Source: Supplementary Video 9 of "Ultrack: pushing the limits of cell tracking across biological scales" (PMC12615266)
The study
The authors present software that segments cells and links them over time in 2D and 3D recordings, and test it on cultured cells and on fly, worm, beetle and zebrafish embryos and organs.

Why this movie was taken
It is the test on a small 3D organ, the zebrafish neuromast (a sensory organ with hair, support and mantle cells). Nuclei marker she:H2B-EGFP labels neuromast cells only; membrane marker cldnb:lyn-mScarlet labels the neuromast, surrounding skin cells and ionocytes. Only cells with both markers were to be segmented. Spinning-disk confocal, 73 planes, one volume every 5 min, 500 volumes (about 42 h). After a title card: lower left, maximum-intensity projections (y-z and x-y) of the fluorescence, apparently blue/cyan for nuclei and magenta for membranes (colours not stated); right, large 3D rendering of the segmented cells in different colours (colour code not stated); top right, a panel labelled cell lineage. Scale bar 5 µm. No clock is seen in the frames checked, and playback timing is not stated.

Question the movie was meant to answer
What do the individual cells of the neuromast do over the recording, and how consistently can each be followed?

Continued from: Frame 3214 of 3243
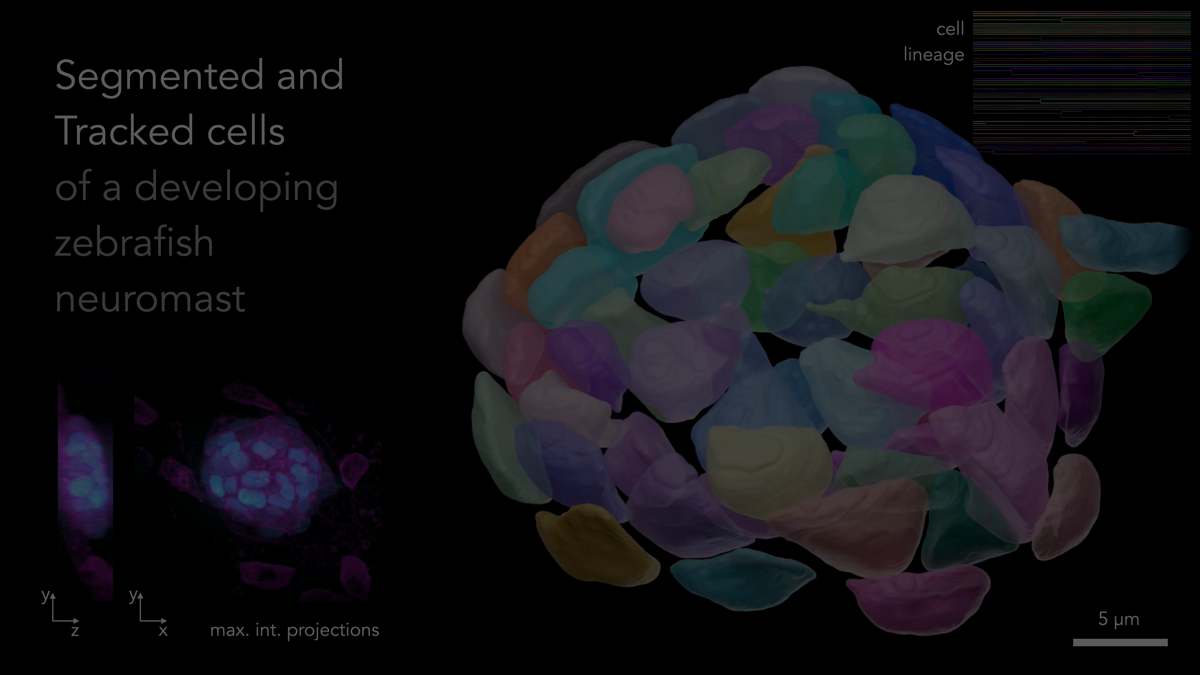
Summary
A neuromast senses water flow: from other work, central hair cells transduce bundle deflection, support cells maintain the organ and replace hair cells, and mantle cells ring it. Here about 50 cells with both markers formed a core inside a mobile rim. The lineage panel grows evenly, so six frames are one 5-minute volume and frame 181 is the start.

Rim cells extended and retracted throughout, and the organ's tapering and rounding reversed. An outlying cell died early (frames 265–337, about 1–2 h), its nucleus breaking into bright fragments that faded. The lineage has eleven forks. Ten match a visible mother replaced by a pair: at about 3.8 and 7.4 h, three at 13.0–13.5 h, two together at 16.9 h, then at 31.3, 35.3 and 37.5 h. The eleventh (about 31 h) loses one branch after 40 minutes and is doubtful. Mitotic chromatin was resolved in several, most clearly near 37.5 h. All lay outside the core, as expected of support cells. Two core tracks ended at about 21 h without daughters. At 1891 one flank deformed for one volume and recovered, probably an artefact. From 3177 the last volume was held.

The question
Partly answered. Most cells kept their neighbours and track identity, and a minority divided. Frames 820, 1212, 1604, 2570 and 2976 show the pairs and forks; the panel by 3116 shows mostly unbranched tracks running to the end. Two mothers (31.3 and 37.5 h) were themselves daughters of earlier divisions, 24 and 20 hours before.

Linking survived the disturbance at 1891–1898 and a half-hour gap in the segmentation of a mitotic cell (2839–2875). It is weakest in the core near 21 h: two tracks stop although the bright central nuclei persist, and neighbouring bodies slide into their places, so identities may have been lost or shifted. No hair-cell marker tested fate, and no manually checked tracks are shown, so the title's "near-perfect" accuracy cannot be judged here.

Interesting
First, around 1723–1789 (21–22 h) a space without bright nuclei, lined by lyn-mScarlet, opened beside the centre, bent the nuclei around it and largely closed. In other work, skin-derived ionocyte pairs invade neuromasts (PMC11528218), and an H2B-EGFP-negative pair entering could look like this; extrusion or movement of the fish could too. Confidence is high that the space opened, low for the cause. An ionocyte reporter, a hair-cell reporter and the raw stacks would test it.

Second, divisions were clustered: three within 35 minutes, two in the same volume, then about 14 hours with none. Five were at one end, three on one flank and two at the opposite end. Local signals or stem-like support cells could produce this, but the numbers are small. Confidence is moderate for the location and low for synchrony. Many neuromasts, with support-cell subtype reporters and Notch or Wnt perturbation, would test it.

Third, the polygonal skin mesh fades mainly between about 1990 and 2350 (25–30 h), while neuromast membranes stay visible and separate bright membrane-marked cells lie around the organ. Skin turnover, loss of the reporter from skin or a depth shift could explain it; bleaching alone seems less likely. A stable skin-membrane marker, an ionocyte reporter and depth-matched slices would distinguish these.

